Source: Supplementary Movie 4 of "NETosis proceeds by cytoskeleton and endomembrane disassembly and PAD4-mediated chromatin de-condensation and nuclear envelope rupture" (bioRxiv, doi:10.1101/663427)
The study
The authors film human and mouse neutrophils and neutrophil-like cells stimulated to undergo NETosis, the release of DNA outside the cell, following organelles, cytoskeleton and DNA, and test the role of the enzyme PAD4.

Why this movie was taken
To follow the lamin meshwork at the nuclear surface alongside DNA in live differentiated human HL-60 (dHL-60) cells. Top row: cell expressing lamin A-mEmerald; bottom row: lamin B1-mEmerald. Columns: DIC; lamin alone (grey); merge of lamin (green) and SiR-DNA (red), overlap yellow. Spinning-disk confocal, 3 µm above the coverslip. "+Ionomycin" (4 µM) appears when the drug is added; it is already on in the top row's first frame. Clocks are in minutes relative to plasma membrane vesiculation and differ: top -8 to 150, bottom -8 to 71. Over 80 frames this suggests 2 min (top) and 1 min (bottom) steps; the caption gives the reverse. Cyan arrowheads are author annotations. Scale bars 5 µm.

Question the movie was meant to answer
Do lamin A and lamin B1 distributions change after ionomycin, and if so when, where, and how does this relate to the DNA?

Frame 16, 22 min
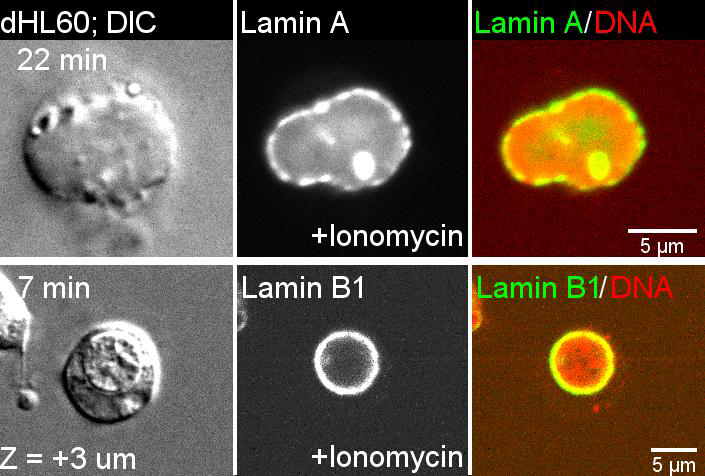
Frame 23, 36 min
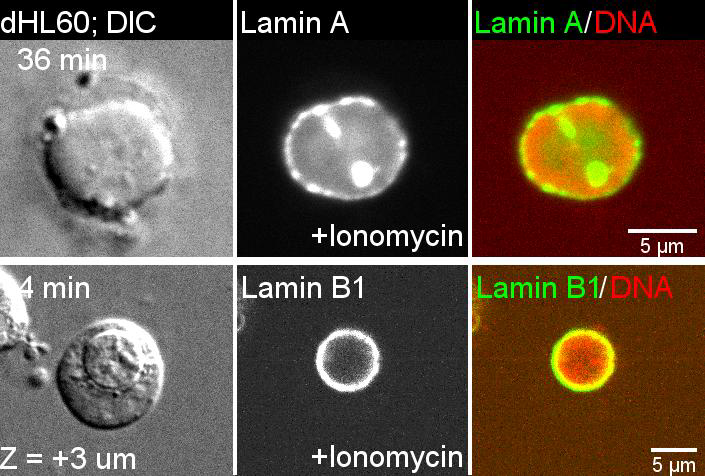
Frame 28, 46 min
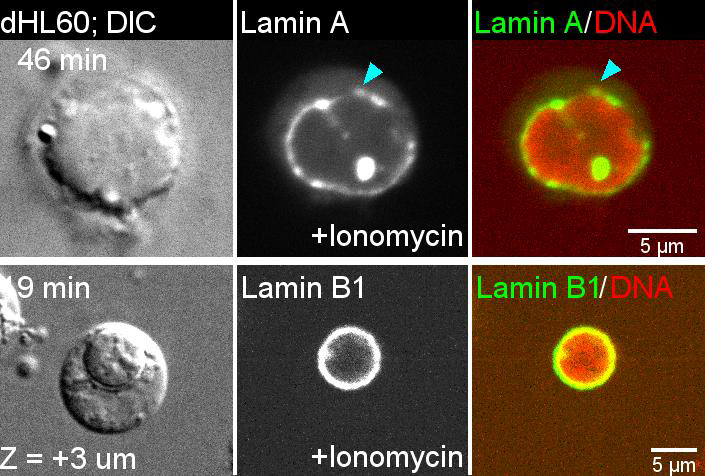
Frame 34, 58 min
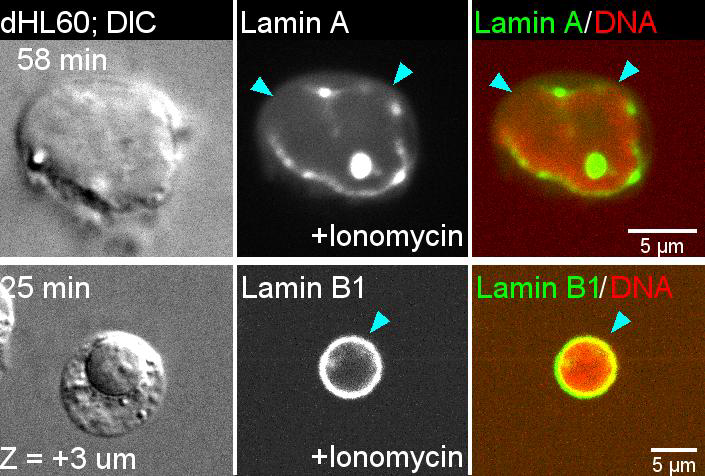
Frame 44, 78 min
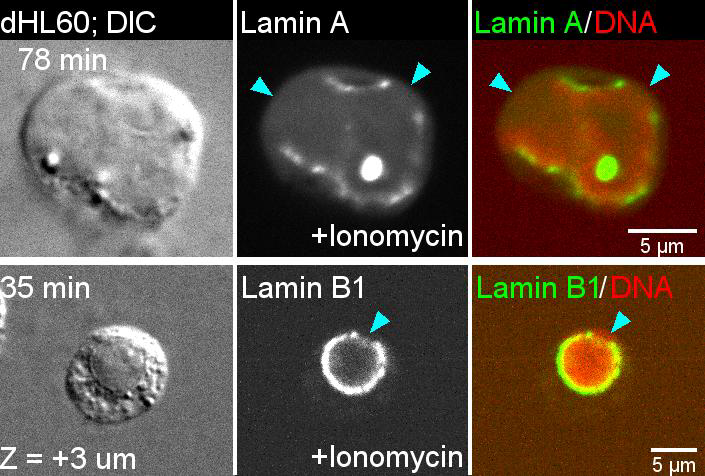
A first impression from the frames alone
Soluble lamin A escapes the nucleus before chromatin does, so the envelope may fail in two steps. Seen: interior lamin A falls by about half between 42 and 44 min, and a haze reaches the cell edge while the DNA keeps its pattern. Rim gaps are obvious only at 46-50 min, and DNA reaches the cell edge by about 52 min. Inference: the envelope first becomes leaky to proteins, through membrane rupture or failed pores, and only later does the meshwork open wide enough for chromatin. The lamin A rim was already thin and blurred at one place, so an opening out of the plane at 42 min is possible. A protein-permeable but chromatin-tight stage would separate membrane failure from lamina failure.

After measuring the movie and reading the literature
Free lamin A spills out as nucleus fails
In one dying neutrophil-like cell, the freely dissolved part of a nuclear scaffold protein spills into the cytoplasm within one frame, just before a clear gap in the scaffold and bulk DNA escape, but the timing is too coarse to say whether this was a separate leak or the start of the rupture.

What cannot be tested comes first: there is one lamin A cell, one optical plane, 1-2 min sampling and no membrane marker. Whether the envelope leaked before it tore cannot be decided here.

The protein loss itself is real, in 1 of 1 cell. Nucleoplasmic lamin A-mEmerald stays at 135-146 grey levels for 20 min, then drops to 74 in frame 27 (44 min) and 61 in the next. In that interval the haze above the nucleus triples, 14 to 46. SiR-DNA brightness and both backgrounds hold steady, and no splice was found, so the signal was redistributed.

The order of events is partly as the first reader said. I first argued that the lamin rim and the DNA failed at the arrowhead in that same frame. A stricter test went against me. After the interior glow is subtracted, rim contrast at the authors' first arrowhead is intact in frame 27 (85 to 106) and falls to 38 in frame 28. A DNA bump there exceeds earlier frames only at low thresholds. Unmistakable DNA exit comes in frame 29, at the left.

Other measurements still argue against a cleanly chromatin-tight stage. In frame 27 the DNA area stops shrinking, and the outline changes shape more than in any of nine earlier frame pairs, at all four thresholds. A neighbouring rim sector had already thinned before the leak. I therefore favour the onset of rupture, with protein faster than chromatin (about 0.6), over a brief separate leak (0.3). An opening outside the plane fits the former. These mechanisms are inferred.

The lamin B1 cell shows no equivalent step, a weak control because its soluble pool is small. Mobile A-type lamins, but not lamin B1, respond to ruptures in fibroblasts, which is consistent.

The two-stage idea is the paper's own. It reports that NLS-mCherry and PAD4 enter the cytosol after decondensation but before nuclear rupture, and its model includes envelope permeabilization. In Movie 18, one cell, I measure cytosolic NLS rising from 12 to 52 over 12-22 min while the DNA outline shrinks. Figure 2D prints this lamin A cell before and after the step but skips frame 27. Figure 7 shows lamin B1 only.

What remains is small: in one cell, free lamin A leaves in one step near rupture, whereas NLS-mCherry in another cell leaks gradually. Whether the early leak is selective is untested. Both reporters and a membrane marker in the same cells, in fast 3D, would decide it.

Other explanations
Probabilities below are exclusive and sum to 1 with the 0.6 above, which includes a first opening outside the imaged plane.
(1) A protein-permeable, chromatin-tight stage of up to about 1-2 frames in this cell (reader's claim): 0.3. For: order in the plane is protein (frame 27), resolved rim gap (28), bulk DNA (29); the authors see such a stage with NLS-mCherry in another cell. Against: DNA outline already changes in frame 27; their leak is gradual over about 10 min, this one is abrupt.
(2) Disassembly of the lamina supplies the haze: 0.07. Against: the nucleoplasm loses signal as haze appears and interior-corrected rim contrast is not reduced in frame 27.
(3) Artefact (focus, scaling, bleaching): 0.03. Against: steady DNA brightness and backgrounds, signal gained outside. A small focus change cannot be wholly excluded from one plane.

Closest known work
Nearest: source preprint 10.1101/663427 (opened): same cell in Fig 2D, same two-stage idea from NLS-mCherry in Fig 6. Left as new: only that the free lamin A pool goes in one step close to rupture, n = 1.
PMC7132277, its journal version: tried, not in the open collection.
PMC9617480 (passages opened): free A-type lamins are diffusible and NLS proteins leak at laser-induced ruptures in fibroblasts; not NETosis.
PMC8909658 (passages opened): the mobile nucleoplasmic A-type pool, but not lamin B1, is recruited to laser-induced ruptures; farnesylated lamins are not. Fits a free lamin A pool absent for lamin B1; not NETosis.
PMC6138659 (passages opened): lamin B1 layer tears about when chromatin expansion starts in PMA NETosis; lamin in fixed cells.
PMC11384698 (passages opened): calpain-1 weakens the envelope in stages; fixed cells, no soluble nuclear marker found in what I read.
PMC7502743 (opened): actin only.

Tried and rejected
My first reading, that rim dimming and a DNA bump at the arrowhead coincide with the lamin loss, was withdrawn: rim dimming disappears after interior correction and the bump depends on threshold. Registration by the bright aggregate lost its target; correlation registration to frame 26 was used but fell to 0.53-0.75 from frame 27, so the 443-pixel gain is not decisive. Lamin B1 cell: interior 76-86 with no step, ring 45 -> 48 slowly. Movies 6 and 7 viewed only: no soluble marker. Movie 20 viewed at 9 frames, not measured. Movie 18: NLS nucleus saturated, DNA segmentation switches near 25 min, so ring values after that are not used. Lamin haze had crept up before frame 27 (8.5 -> 14.3 over 20 min); it may be blur from a shrinking nucleus or a small slow leak, which I did not separate. Tests that cannot be run here: 3D stacks, membrane marker in this cell, more cells, finer time.

